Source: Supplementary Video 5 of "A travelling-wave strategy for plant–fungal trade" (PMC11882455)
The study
The authors grow mycorrhizal fungi with carrot root organ cultures in two-compartment plates. The fungus, but not the root, can cross into a second compartment, where they map the hyphal network with an imaging robot and film the inside of hyphae. The hyphae are aseptate (no internal cross-walls).

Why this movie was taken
It gives example raw videos behind the kymographs used to measure movement inside hyphae. Rhizophagus irregularis strain A5, bright-field, ×100 objective, no dye or label, so any cytoplasmic object with enough contrast can be seen. Five panels, each a different biological sample: a, 1 day; b and c, 4 days; d, 5 days; e, 11 days after the fungus crossed into the fungal compartment. Arrows at lower left: purple (up) is the tip direction, green (down) the root direction. Videos in the study were recorded at 20 or 25 frames per second for 20–60 s; the printed clock runs from 00:00.00 to 00:59.55 (read as min:s). It is not stated whether every panel covers the whole time. Scale bars 10 µm.

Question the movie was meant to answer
Do the contents of the hyphae move, in which direction and how fast, and does this vary over time, along the hypha or between samples?

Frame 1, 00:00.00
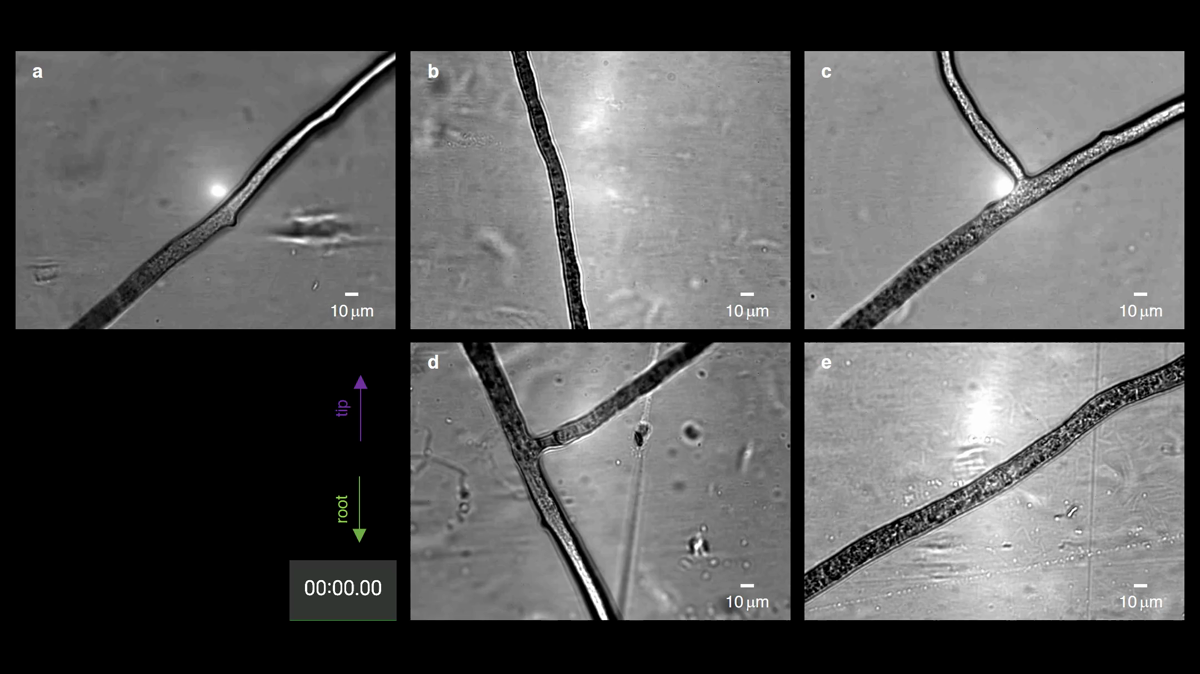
Each panel shows a living tube of *Rhizophagus irregularis*, part of a network that trades with its host root. The fungus depends on the root for carbon, delivered as lipids and sugars, and returns phosphorus and other nutrients gathered from its surroundings. Because its hyphae are aseptate, nuclei, lipid droplets, mitochondria and vacuoles share one continuous cytoplasm, so supplies can travel tipward and rootward in the same tube. In other work, AM hyphae show such two-way streaming; pressure-driven bulk flow and motors on the cytoskeleton could both contribute.

The hyphae here are intact and full. In the 11-day sample (e), densely packed granules fill the tube from wall to wall, with no empty stretch or cross-wall in view. Without a label, these granules cannot be assigned to organelles, though lipid droplets are probably among them. In c and d, a root-side hypha opens into two tipward arms, so the contents can divide or merge there. The pale, glassy stretches in a, c and d probably reflect focus and refraction at the wall rather than emptiness.

One still cannot reveal flow. The coming frames test whether the granules move, which way and how fast, and whether opposing streams share a tube.

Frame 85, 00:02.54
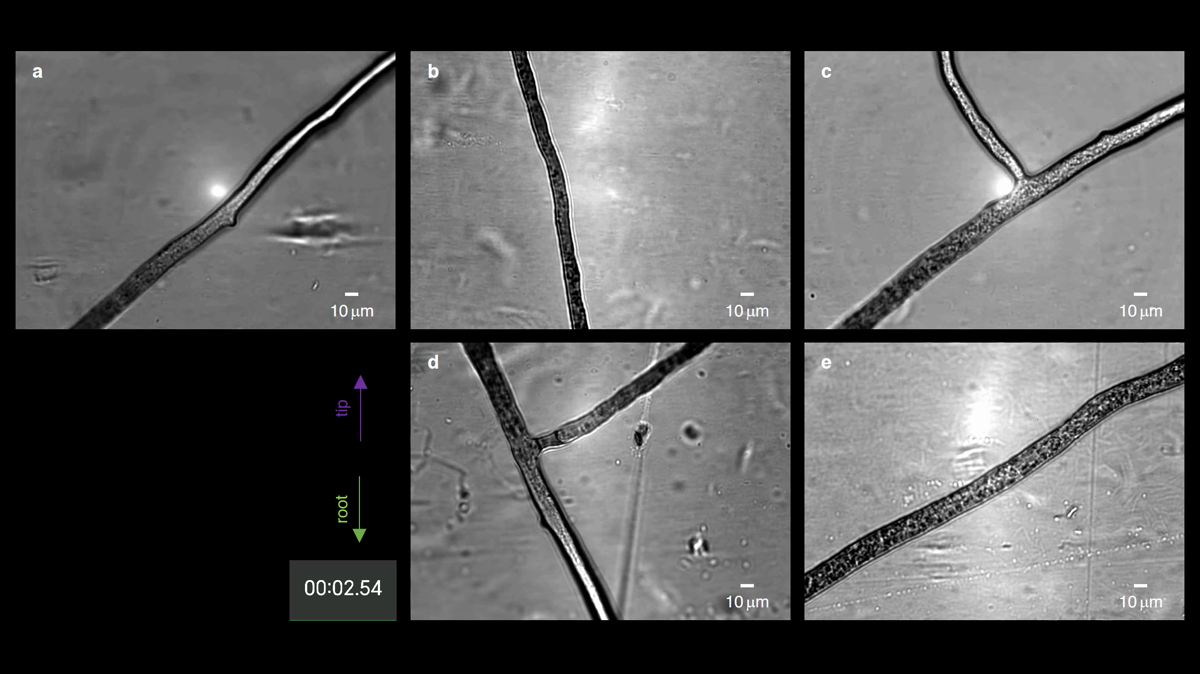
The hyphal contents are moving inside tubes that stay put, and the five samples do not move alike. In c, cytoplasm in the trunk and in the tipward arm that continues its line runs rootward at about 12-15 µm/s, slows as one column, halts at about 1.9 s and starts back tipward. The fork's other arm barely moves. In b and the trunk of d, granules travel steadily tipward at 5-6 µm/s, and at about 4 µm/s in d's side arm. In a, most contents creep rootward at 2-3 µm/s while a few particles go tipward at about 6 µm/s. In e, the packed granules only jostle, with almost no net travel.

A whole column that brakes and turns together fits a changing pressure difference along the tube. Particles moving against their neighbours in a suggest motors as well. Both causes are inferred. In other work, AM hyphae showed flow reversals within seconds and two-way movement in one tube (PMC6584331).

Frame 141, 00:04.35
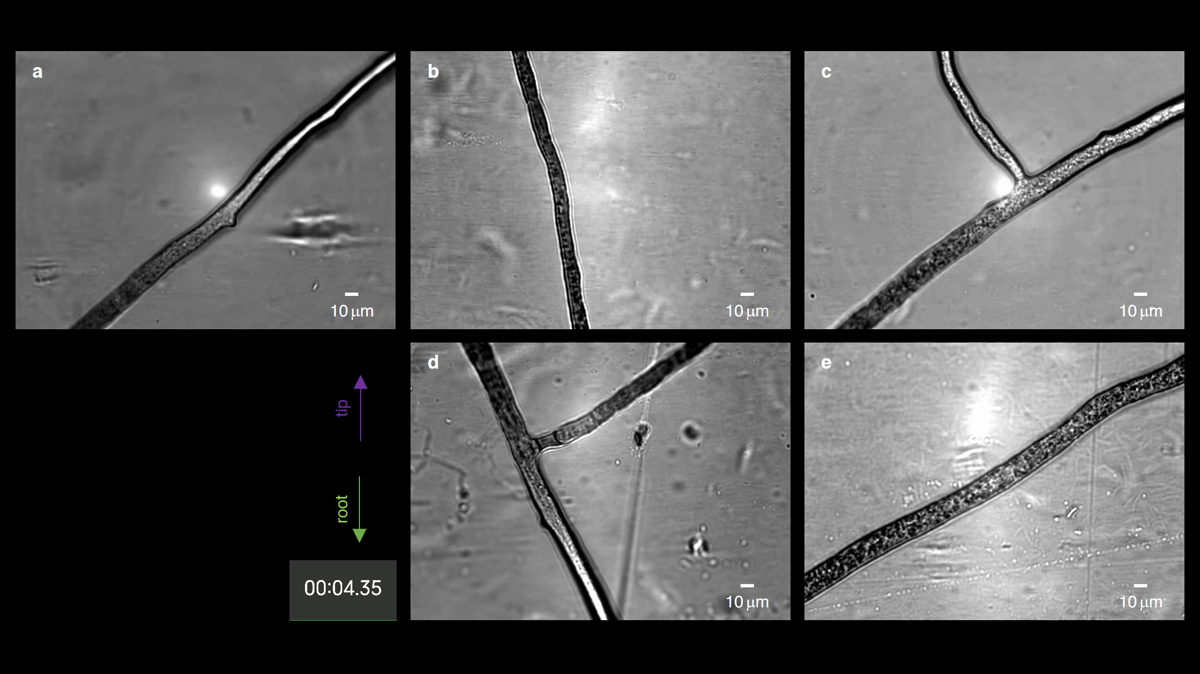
The contents of c now flow tipward, peaking at 5-6 µm/s near 3.5 s and then slowing. The trunk and the arm in line with it keep changing speed together, as one connected column would, while the second arm stays almost still. Meanwhile a accelerates the other way: most of its contents run rootward, rising from about 3 to 9 µm/s, with a minority still going tipward. The packed granules of e leave their near-standstill at about 3 s and set off rootward, reaching 6-8 µm/s by the end. In b and d, tipward traffic holds at 5-6 µm/s.

The hyphae neither fill nor drain as this happens, and granules do not pile up at the forks. Flow through each stretch must therefore be matched further along the network, where growth, uptake or other branches could take up or release volume. Speeds of this size lie within the broad range reported for AM hyphae, with a mean near 19 µm/s (PMC6584331), and are far too directed for Brownian jitter.

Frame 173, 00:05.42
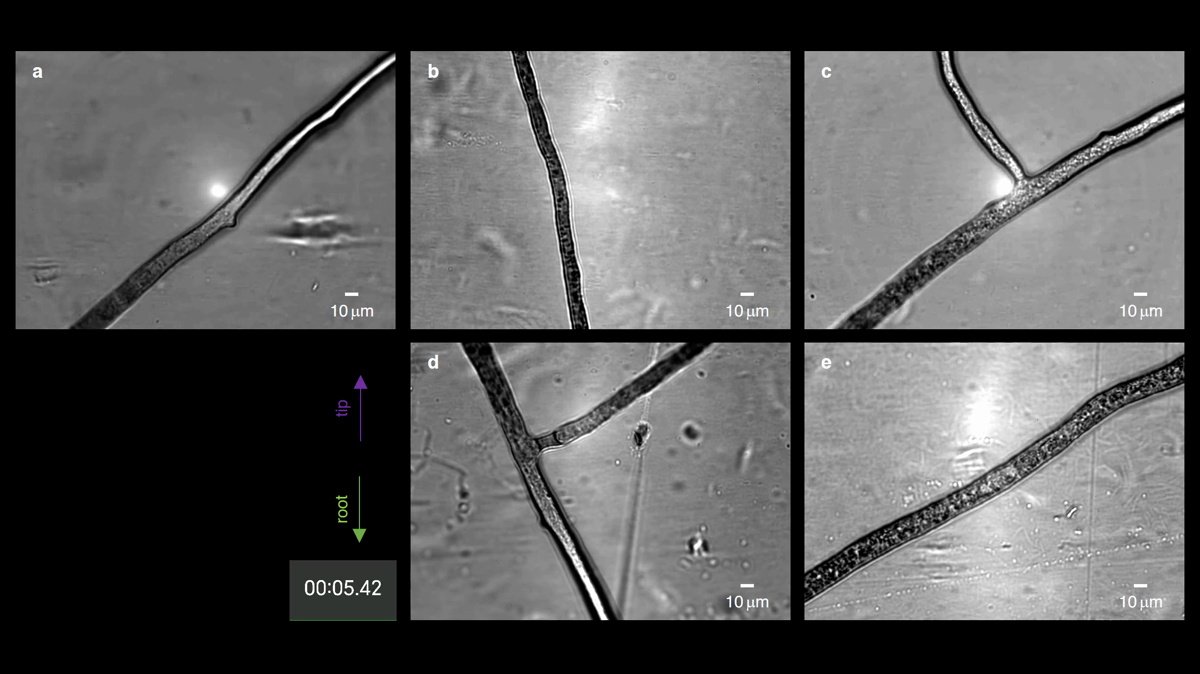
The column of cytoplasm in c reverses again, halting at about 4.8-5.0 s after its brief tipward run and turning back toward the root. Trunk and in-line arm turn within about 0.2 s of each other, so the turn spreads over more than 200 µm almost at once. That favours a pressure change acting on the whole column over granules switching direction one by one. Contents of a and e continue rootward, at roughly 9 and 8 µm/s, while b and d keep sending granules tipward at 5-6 µm/s. The small knob on a's wall, perhaps a branch stub, and all wall outlines keep their shape.

Tip growth is far slower than this: in a microfluidic study of germinating AM spores, hyphae approaching fusion advanced about 0.1-0.3 µm per minute (PMC10964749). Filling new tips therefore cannot account for these flows, and rootward runs show that much of the cytoplasm shuttles back and forth rather than only supplying growth.

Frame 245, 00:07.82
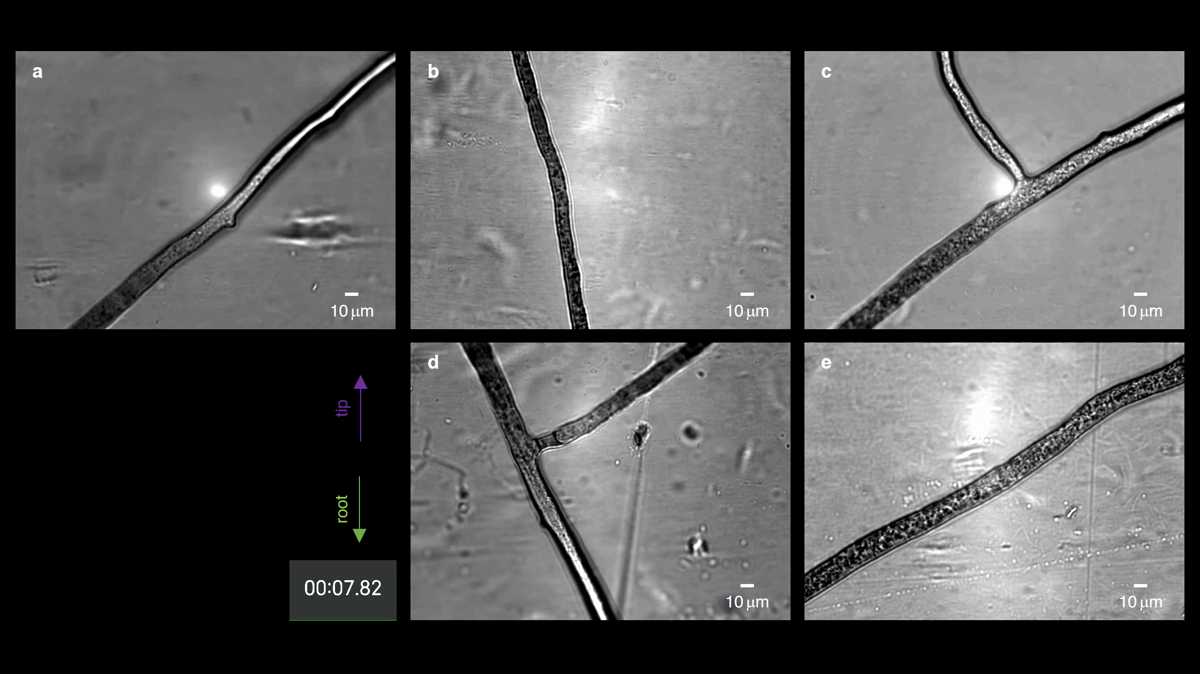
The contents of c gather speed toward the root, from about 3 to 10 µm/s in the trunk and slightly faster in the in-line arm. The 1-day hypha a is also running rootward, at about 12 µm/s on the root side of the knob and roughly 15-20 µm/s just tipward of it, where the tube looks narrower. The same flow passing through a narrower bore would be expected to move faster. Granules in that glassy stretch show that it is full of moving cytoplasm, so its smooth look is optical.

In the same tube of a, other particles continue tipward at 5-6 µm/s, concentrated toward one side. Opposing traffic therefore shares one hypha, which simple one-way bulk flow cannot produce. Motor transport along the cytoskeleton could carry granules against the stream, though no motor or track is visible here. In e the stream stays rootward at about 6 µm/s. In b and d tipward traffic continues without change.

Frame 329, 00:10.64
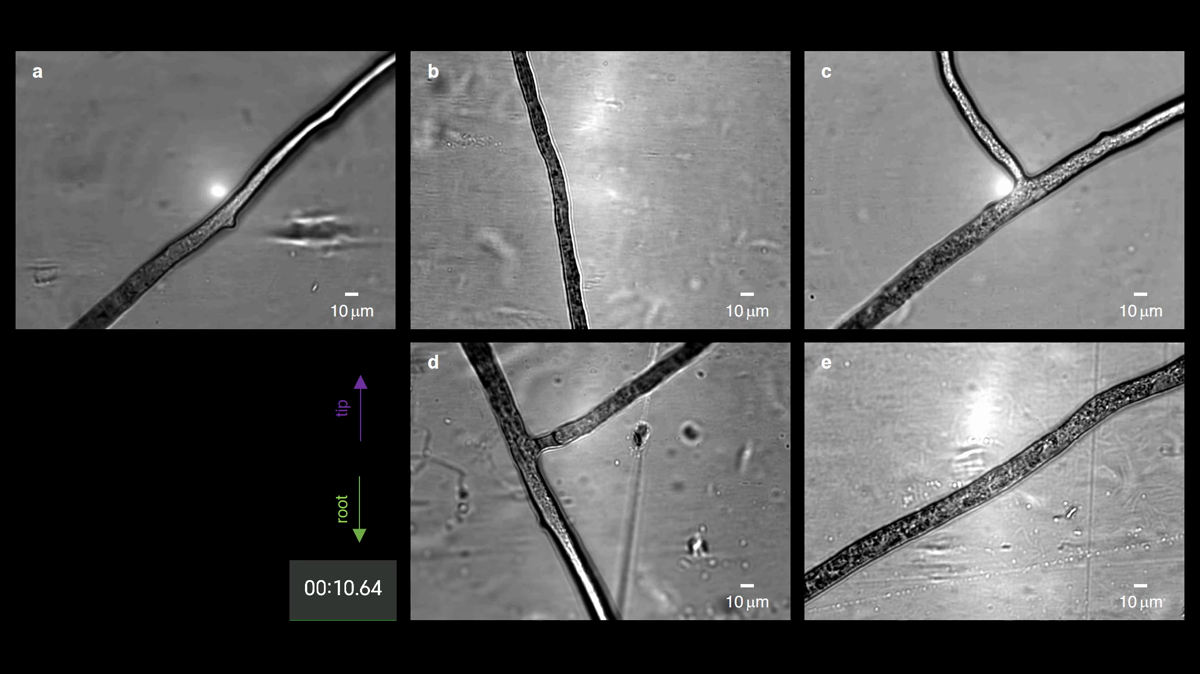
The stream in e speeds up toward the root, from about 6 to 12 µm/s, and carries a smooth wedge-shaped pocket with it. The pocket slides rootward past darker, packed granules at about the speed of the stream, so it is cargo rather than a fixed feature of the wall. A vacuole or a patch poor in organelles could look like this. The same movement brings smoother contents into the middle of the tube.

In c, trunk cytoplasm also accelerates rootward, to about 14 µm/s. Along the edges of its trunk a few granules move tipward at about 4 µm/s against the central column. In a the opposed populations persist, and in b a weaker rootward population runs against the dominant 5-6 µm/s tipward traffic. Two-way movement within one tube is thus not special to a single sample. In the side arm of d, the paler base and darker tipward part hold still while granules run tipward past them, so that shading is probably focus or tube depth.

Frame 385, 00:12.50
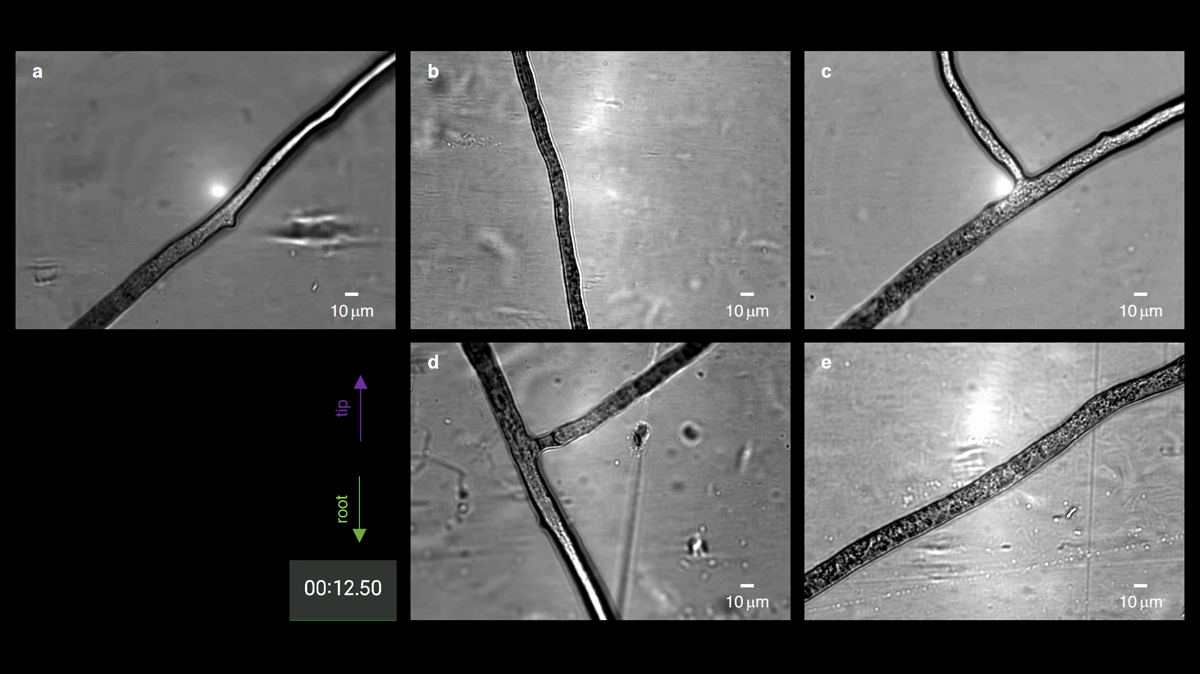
The stream in e peaks at about 12 µm/s rootward near 11 s, brakes within about 1.5 s and comes to rest at 12.5 s. The slowing occurs along the whole 350 µm in view, fast where the granules had been fast, as expected if the force driving the column is removed or opposed. In c, rootward flow reaches its own maximum near 12 s, about 16 µm/s in the trunk and 18 µm/s in the in-line arm. These are separate samples, so their different timing shows that each network sets its own rhythm.

The packed granules in e move fastest along the middle and one side and slowest by the other wall, so the column shears rather than sliding as a rigid plug. In a, rootward flow at about 6 µm/s and tipward particles at a similar speed still share the tube on both sides of the knob, supporting continuous cytoplasm there. Traffic in b and d remains tipward.

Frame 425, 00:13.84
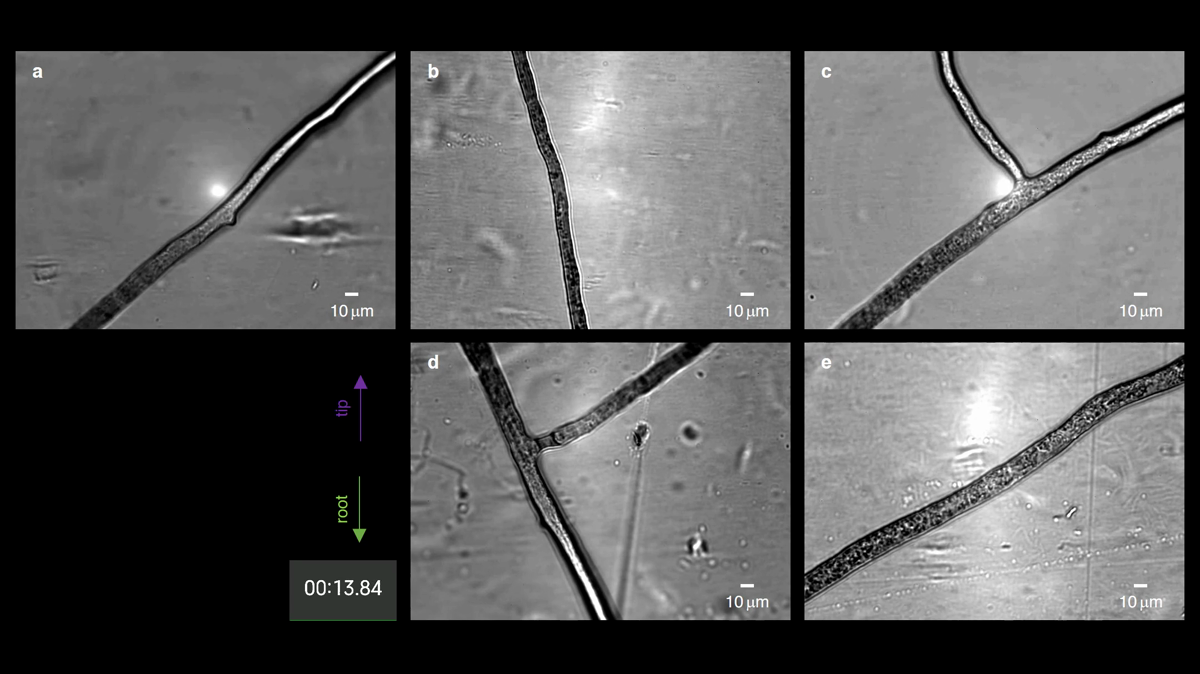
Two hyphae reverse within a second of each other, in different samples. After its halt, the stream in e turns tipward and reaches 3-5 µm/s. In a, most of the contents stop running rootward at about 13.2 s and swing tipward, on both sides of the knob at the same time. With the main stream now going the same way as the tipward minority, a no longer shows two clear opposing populations. In c, the rootward column has passed its peak and is slowing, from about 15 to 12 µm/s.

The drive is therefore not constant: the main stream can change sign within seconds, while the particles that had been going tipward in a continue the way they were going. This contrast suggests two transport processes, a reversing flow of the whole cytoplasm and a steadier tipward transport along it. The second is probably motor-driven, but that is inferred from its steadiness. In b and d the 5-6 µm/s tipward traffic shows no reversal.

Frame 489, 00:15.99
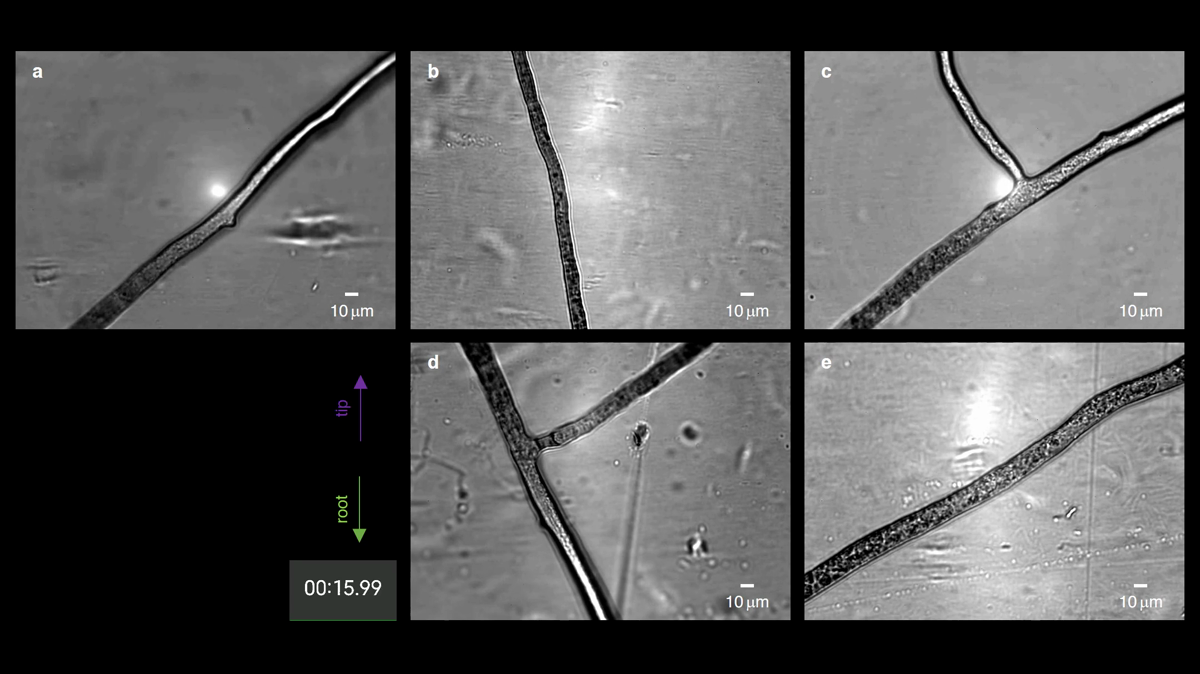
The column in c slows steadily from about 12 µm/s rootward almost to rest by 16 s, and the tipward run in a ends at about 15.7 s with a turn back toward the root. In e the stream continues tipward at about 4 µm/s.

The fork in c shows how flow is shared. Trunk and in-line arm have followed almost exactly the same time course since the start, with the arm about 1.2 times as fast, so they behave as one pipe. The second arm is also full of granules, but its contents have no net speed above about 0.5 µm/s, apart from a few creeping objects. Nearly all the moving cytoplasm therefore passes between trunk and one arm. A blocked or slow-growing end, higher resistance, or balanced pressure in the side arm could explain this; none can be seen here. The arm looks much narrower than the trunk, yet is only slightly faster, so apparent width probably does not give the true bore.

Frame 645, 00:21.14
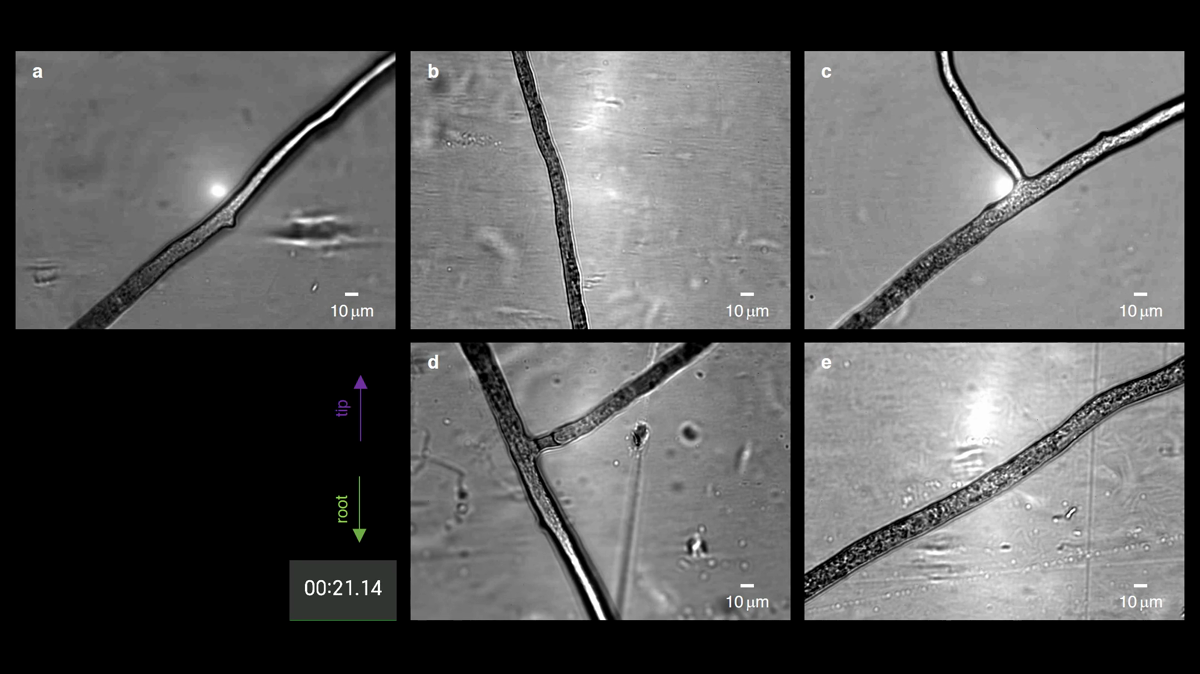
The contents of c turn at 16.1 s and accelerate tipward to 12-15 µm/s, while most of a runs rootward again. Both of these clips end at about 20 s and then hold a still image. In e the stream rocks: tipward until 17.3 s, rootward at about 3 µm/s until 19.3 s, then tipward again, reaching about 6 µm/s. A smooth patch just rootward of the upper bend sways with it and ends near where it began, so its fixed position reflects cancelling movements rather than anchorage. It could be a vacuole or an organelle-poor pocket.

At the base of d's side arm, a rounded boundary had eased about 2 µm toward the trunk and now moves back. Granules have passed it toward the tip at about 4 µm/s along one side of the arm, and others run rootward along the opposite side. A complete cross-wall would not allow this, so the end of a large vacuole, with cytoplasm slipping around it, is a better guess.

